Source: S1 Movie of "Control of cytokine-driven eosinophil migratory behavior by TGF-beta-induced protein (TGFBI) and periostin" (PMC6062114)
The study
The authors purify eosinophils from the blood of donors with allergy, with or without mild asthma. They compare adhesion and motility of these cells on two related extracellular matrix proteins, periostin and TGFBI, in the presence of IL-5, IL-3 or GM-CSF.

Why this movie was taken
It complements a 20 h bead-clearing motility assay by viewing individual live cells. It is one of four movies (periostin or TGFBI, each coated at 5 or 10 µg/ml). Here the glass was coated with the longest periostin variant (PN-L) at 5 µg/ml, then blocked with serum; IL-5 was at 50 ng/ml. Single panel, differential interference contrast (DIC), 63x oil objective, no fluorescent marker; the grey relief shows cell outlines, granules and nuclear lobes. The methods give 5 min videos at 1 frame/s, which fits the 301 frames; the caption gives 20–35 min after IL-5 addition, so the exact start is unsure. No clock is printed. Scale bar 25 µm.

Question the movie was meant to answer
What shapes do the eosinophils take on this coating, how are their contents arranged, and do they move, and if so how?

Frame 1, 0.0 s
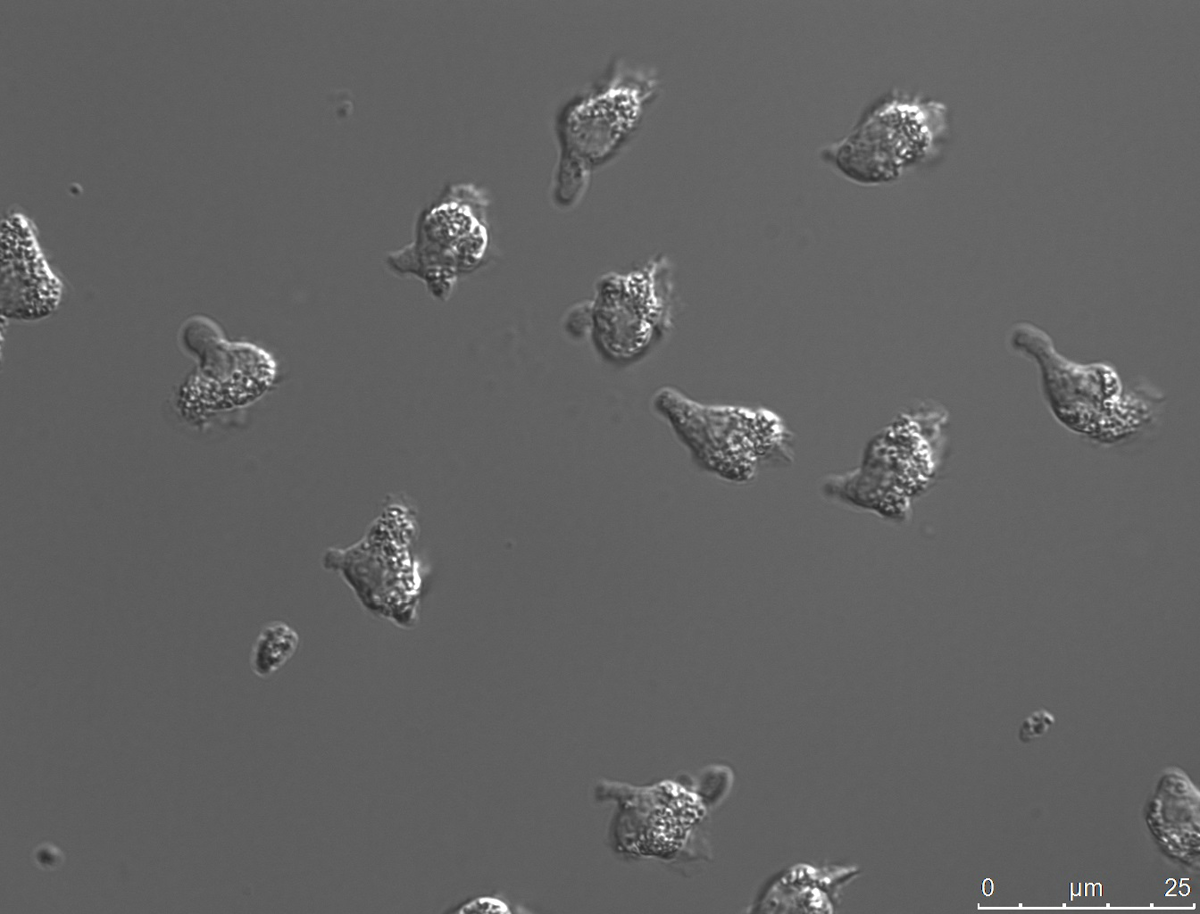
These are human blood eosinophils, crawling-capable granulocytes that carry a lobed nucleus and a dense store of cationic-protein granules. IL-5 signals through its receptor to activate integrins and reorganise the cytoskeleton. In earlier work, activated αMβ2 integrin is the main eosinophil receptor for periostin, a matrix protein abundant in allergic airways. A cell moves if actin pushes out a front, adhesions grip the coating, and myosin contraction frees the rear. The experiment asks whether periostin supports that cycle or merely holds the cells.

Most of the eosinophils are already attached and polarised, as expected after some time in IL-5. Many have a thin, frilled, granule-free margin, probably an actin-rich lamella, on one side and a smooth knob or tail on the other. Granules crowd the body between them and often reach the base of the frilled margin. The knobs look largely granule-free. IL-5-stimulated eosinophils are known to push the nucleus into a rear "nucleopod", but here several smoother areas, probably nuclear lobes, lie within the body, so I would not assume every knob holds nucleus. Several cells bear two protrusions, so their polarity may be less settled. Frilled margins tend to face a similar way, suggesting a shared cue, but one frame cannot establish movement or its direction.

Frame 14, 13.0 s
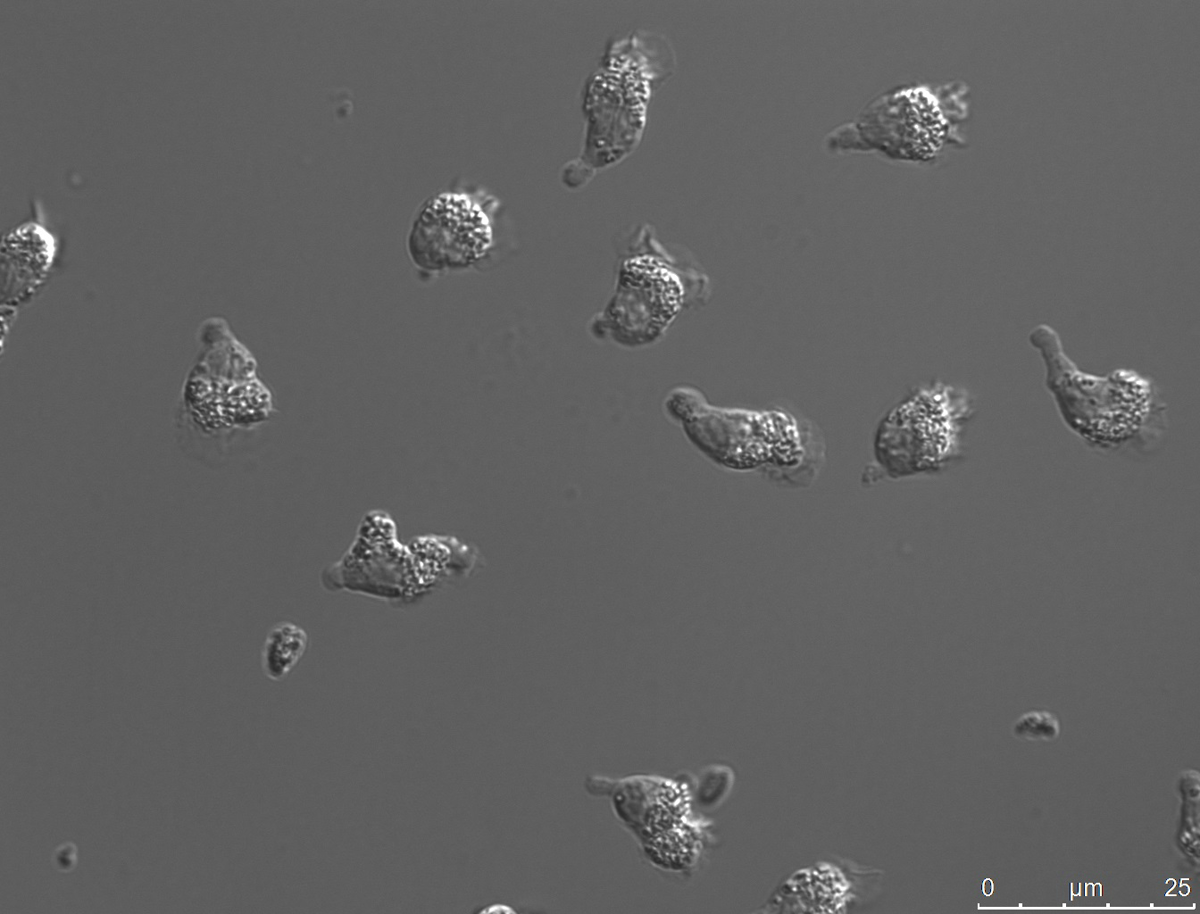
The eosinophils are crawling, so this periostin coating lets adhesions turn over as well as grip. Bodies and rear knobs advance together by roughly 2–4 µm in 13 s in several cells, on the order of 10–20 µm/min, typical of fast amoeboid granulocytes. Thin lamellae fan out at the front, probably by actin polymerisation, while tails narrow or shorten, probably by myosin contraction and adhesion release. One cell draws in both rear protrusions and rounds up with little displacement, so retraction need not bring net advance.

Granules follow the front: in several cells they pack against the lamella, leaving a smoother, probably nuclear region behind them. Knobs that shrink to stubs are unlikely to hold a nucleus.

Polarity is still adjustable, as one cell pushes out a new granule-filled lobe beside an older one. Many fronts share a direction, but another cell spreads a different way. A loose particle also drifts with the majority, so gentle flow may contribute to the bias.

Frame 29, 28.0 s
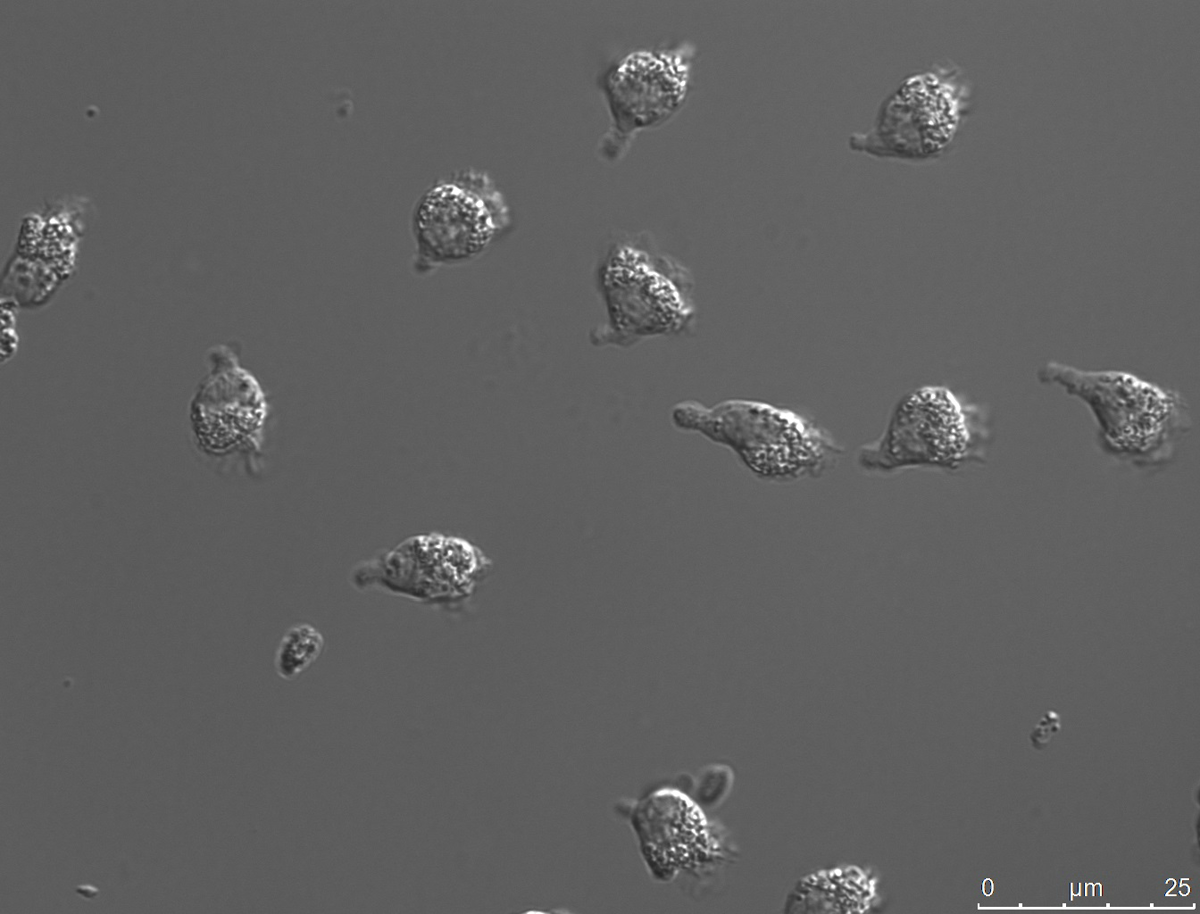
The eosinophils are now mostly in the rear-recovery part of the crawling cycle, each on its own schedule. The most elongated cell draws its tail knob in by about 5 µm while its front gains little, so it shortens and rounds, probably through myosin contraction as rear adhesions let go. Other cells keep their knobs nearly fixed as the front reshapes or edges ahead, suggesting some tails still grip the periostin.

Polarity is being settled by competition. The two-lobed cell withdraws one granule-filled lobe within about 10 s, its contents merge into a single body behind the surviving front, and its rear knob follows by about 4 µm. Granules are therefore carried with the flowing cytoplasm rather than fixed at a front; in several rounded cells they are now spread more evenly.

The previously rounded cell has kept a small frill and now enlarges it, so it rounded without losing its front. One cell moves about 3 µm roughly at right angles to the majority while loose particles drift, so passive flow alone cannot explain the crawling.

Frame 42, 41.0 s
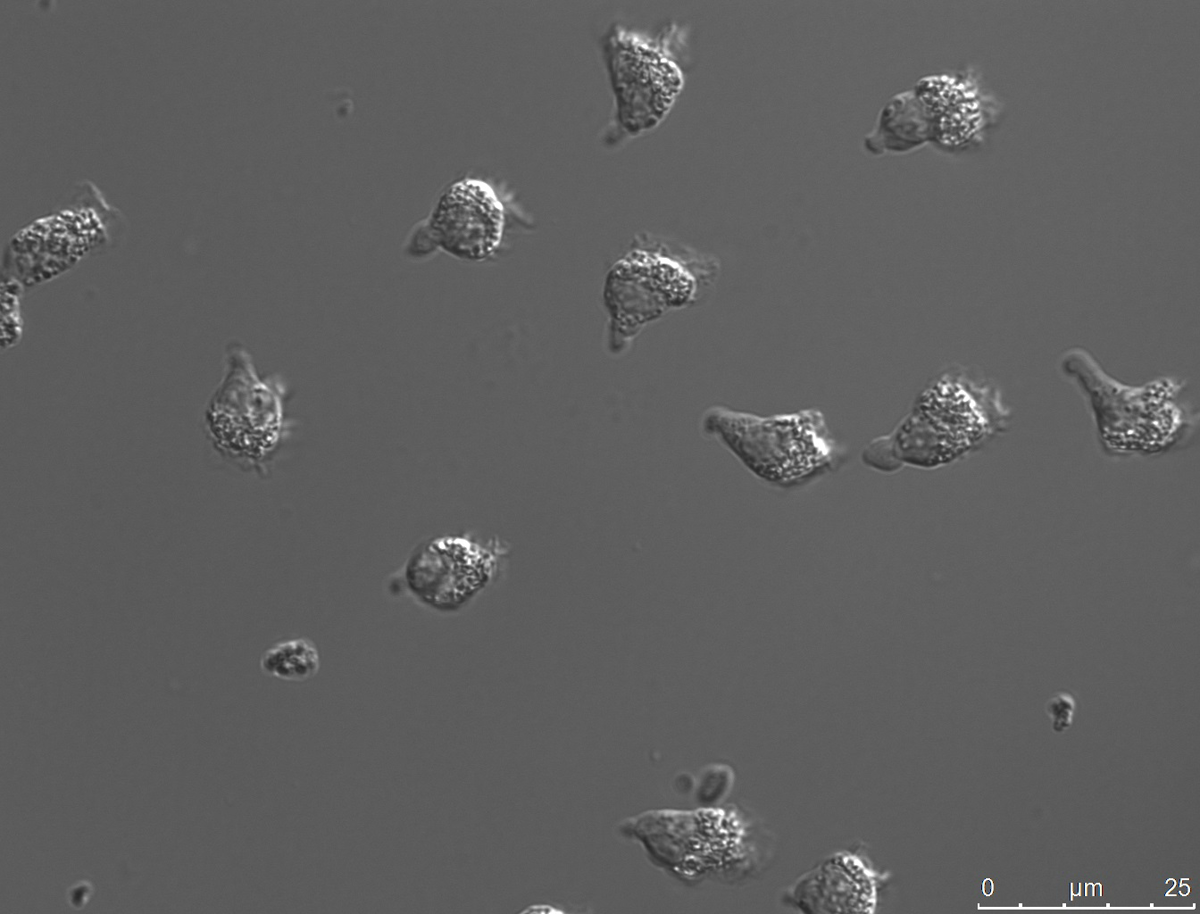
The eosinophils return to front extension, and some now sort their contents along the front–rear axis. Within about 4 s, one cell develops a waist separating a granule-packed front from a smoother rear body, probably nuclear, with a small knob still behind it. Its front gains about 3 µm and its knob about 2 µm. Granular cytoplasm probably surges ahead while the stiffer nucleus lags, with cortical contraction perhaps tightening the waist.

Two other cells swell their rear knobs into smooth bulbs as their bodies advance. Contraction may be forcing cytoplasm backward; a nuclear lobe could be entering, but DIC does not settle this.

Elsewhere, rear recovery continues: the formerly two-lobed cell rounds and draws its tail in by roughly 4 µm, while other tails gain only about 2 µm. The cell whose front points across the majority gains little in that direction; its body instead shifts about 2 µm sideways, the way most cells are going, with new fine protrusions. Loose particles now drift in different directions, so the steady flow suggested earlier is less likely.

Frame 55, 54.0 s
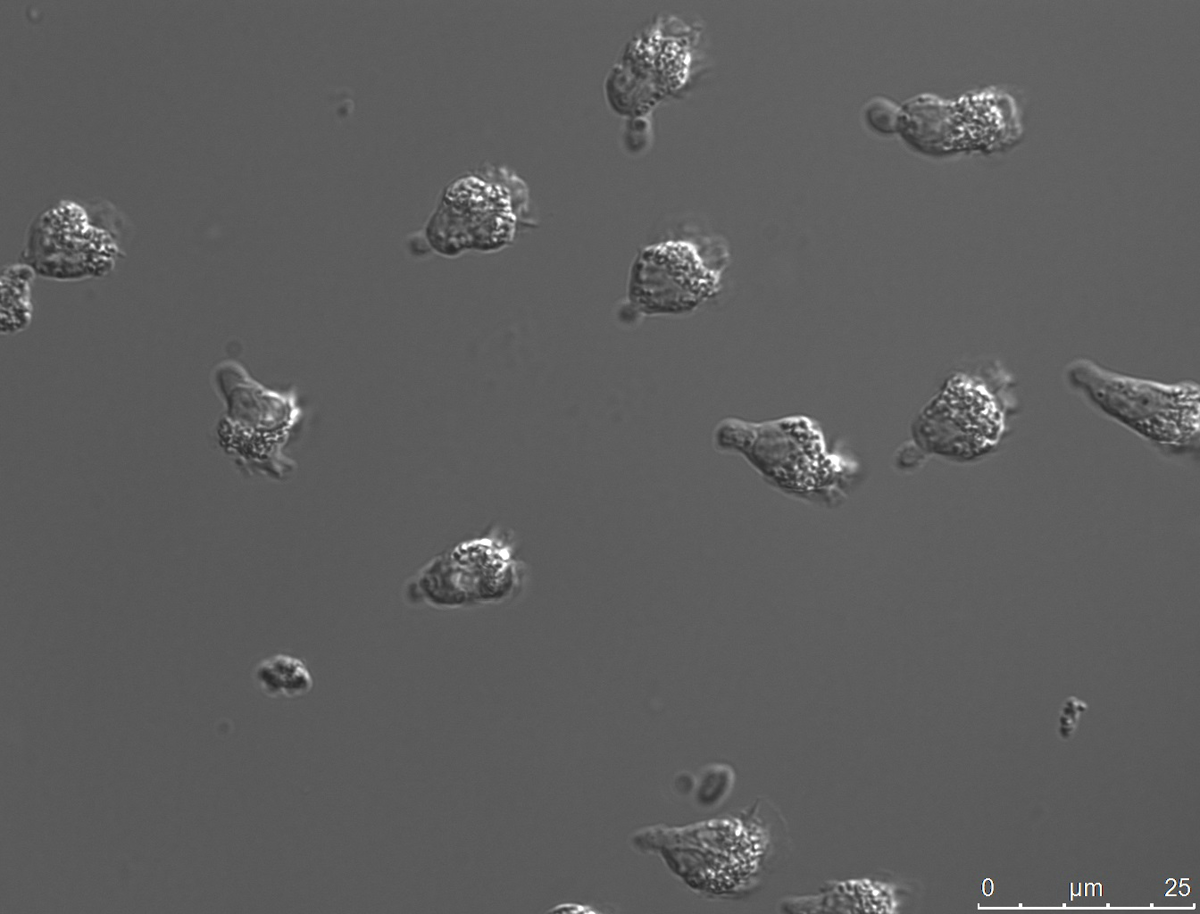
Granule–nucleus sorting recurs, supporting the idea that granular cytoplasm surges ahead while a stiffer body lags. The upper central cell now narrows between a granule-rich front and a smoother rear, with its tail thinned to a stalk ending in a bulb. The cell facing across the majority keeps its granules packed at its front and a smooth, probably nuclear region behind, as it has since about 28 s, so sorting need not be brief. It still makes little headway.

In the cell that had a waist, the smooth rear body joins the front as the constriction broadens. Its front advances about 3 µm while its knob stays nearly in place and swells, so the cell lengthens; probably the rear adhesion holds while contraction pushes cytoplasm into the knob.

The two bulbs that had swollen earlier now shrink as their bodies round up, one drawing forward about 3 µm. They were therefore probably filled mainly by mobile cytoplasm, making lasting nuclear entry less likely there. Fronts also remain adjustable: one cell turns its lamella sideways, and another's granular front becomes notched into two lobes.

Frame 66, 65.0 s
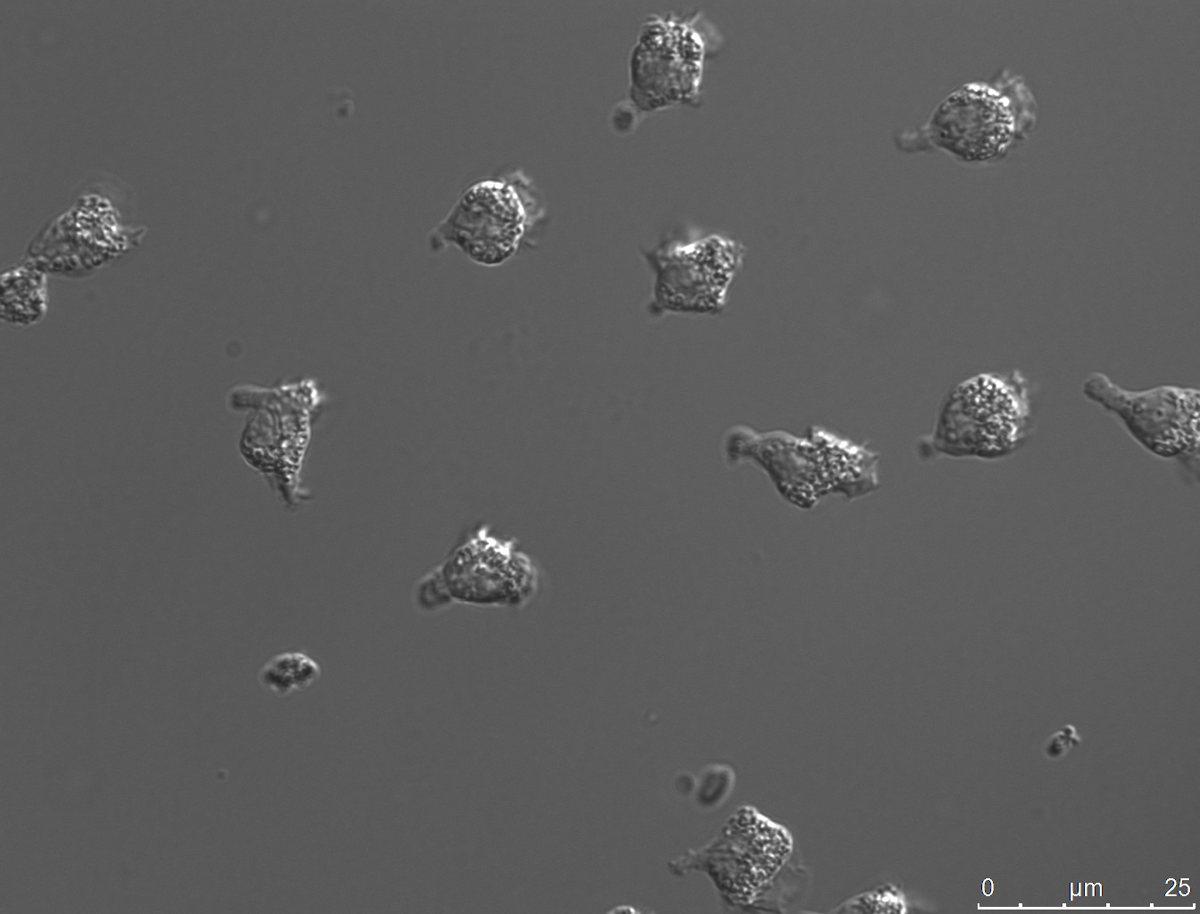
The rear body of the waisted cell catches up with its front. Its granule-packed front rounds while the smooth rear body merges into it, and within about 5 s the knob collapses from a bulb to a thin tail. The rear end gains about 4 µm and the front only 1–2 µm. Rear contraction probably drives the probable nucleus and cytoplasm forward as adhesion weakens, so the waist is a temporary lag. The upper central cell also loses its waist as its rear joins the body.

In a neighbouring cell, the order of advance is clear: a blunt, granule-poor protrusion forms first, then granules fill it over about 4 s while the knob barely moves. Actin probably opens the front before the granular cytoplasm enters.

The cell facing across the majority disperses its granules toward another corner, and its former front tapers into a narrow process, so it is probably repolarising. The large cell near the lower edge shifts its lamella to another side as its tail advances about 4 µm.

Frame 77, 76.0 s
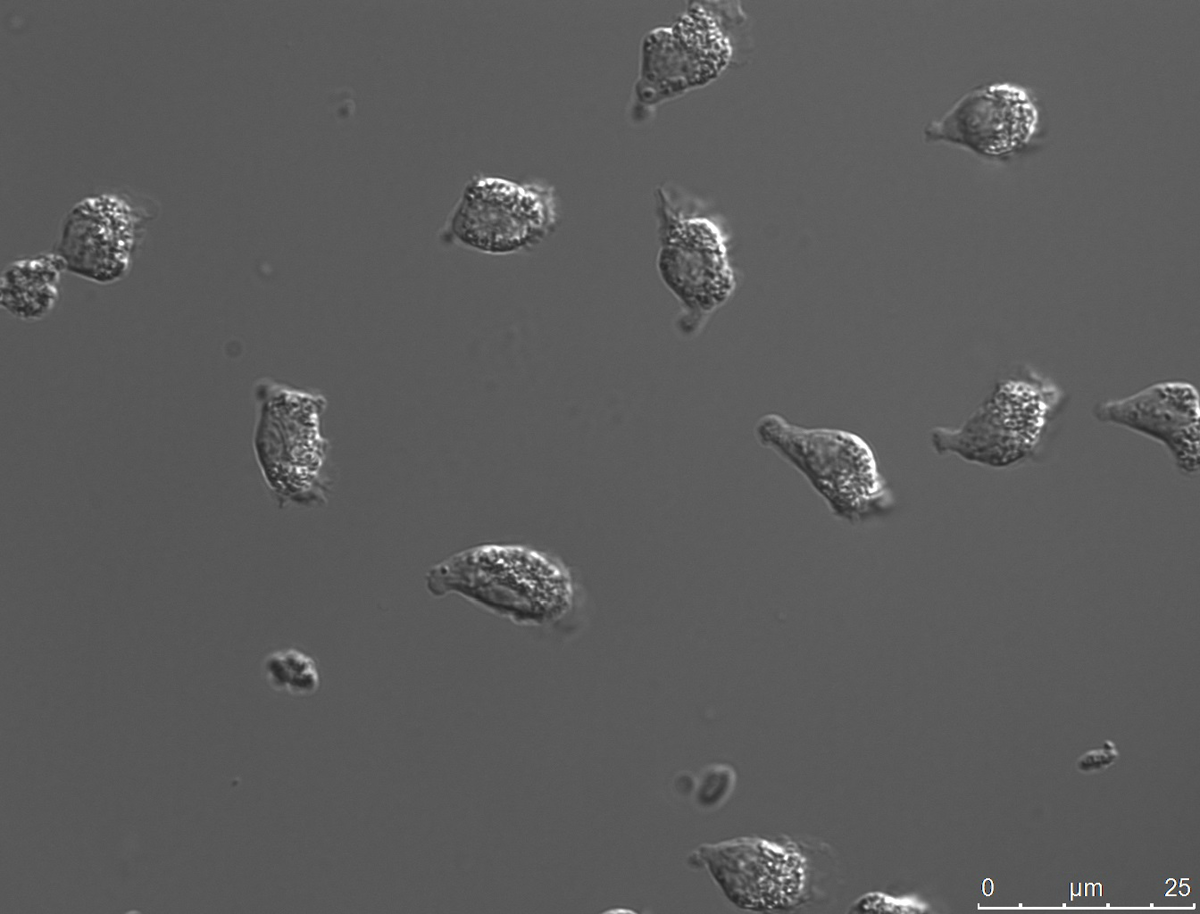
The eosinophils steer by replacing one protrusion with another, and their contents and rear follow. The cell just below the upper central one sends up a fine spike about 5 µm long. Granules then fill a lobe beside it while the old side corner draws in, and the knob swings about 4 µm to the opposite end. Front selection and cortical contraction probably realign the whole cell. The previously notched cell turns similarly: a granule-poor flap emerges, granules pack behind it within several seconds, and the knob advances about 4–5 µm. This again supports actin opening the front first.

The waist returns in the upper central cell as its granular front surges ahead of a smoother, probably nuclear rear, so this lag can repeat.

The cell facing across the majority withdraws its upper knob, and its tapered lower end broadens, fills with granules and bears fine projections. My earlier suggestion that it was repolarising now looks doubtful: it probably renewed the same front.

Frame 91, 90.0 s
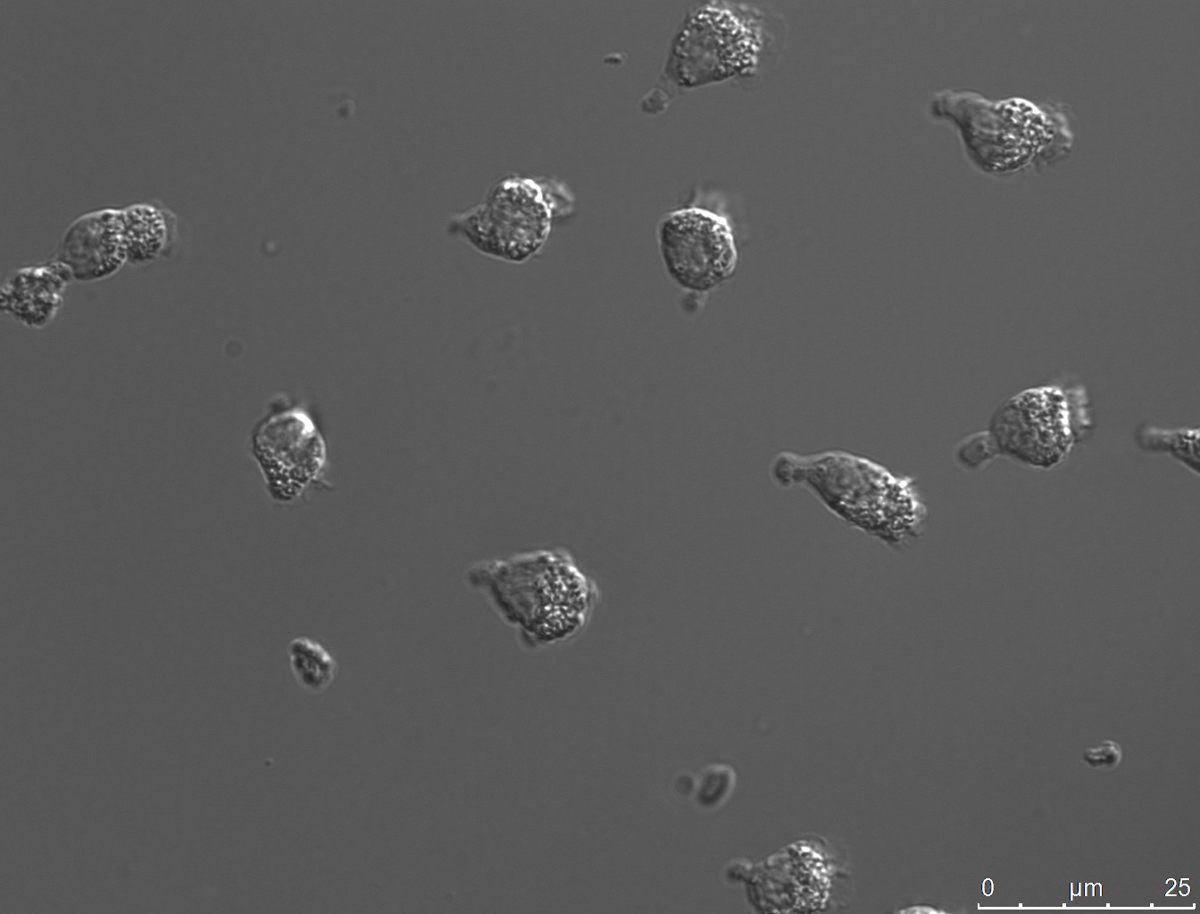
The eosinophils complete the step in which cell contents follow a newly opened front. The upper-left cell spreads a thin, granule-poor veil, and granules fill it over about 5 s. A sharp waist then separates this granule-packed lobe from a smoother, probably nuclear rear body that barely moves. In the elongated cell right of centre, a frilled veil leads before granules occupy it; front and rear both advance about 4–5 µm, so this is net crawling.

Rear recovery takes another form in three cells, where rounding bodies leave smooth knobs on narrow necks. Cortical contraction probably squeezes cytoplasm forward while residual adhesion delays the knob, though the knobs still follow by about 1.5–3.5 µm. DIC cannot exclude a nuclear lobe inside. The two cells nearest the lower edge draw their tails in by about 5 µm as they shorten. The large central cell has also packed its granules behind the front by about 83 s, leaving a broad, smoother rear.

The cell facing across the majority re-forms an upper knob, then rounds with granules at its lower end, which gains no ground. Renewing a front therefore does not ensure advance.

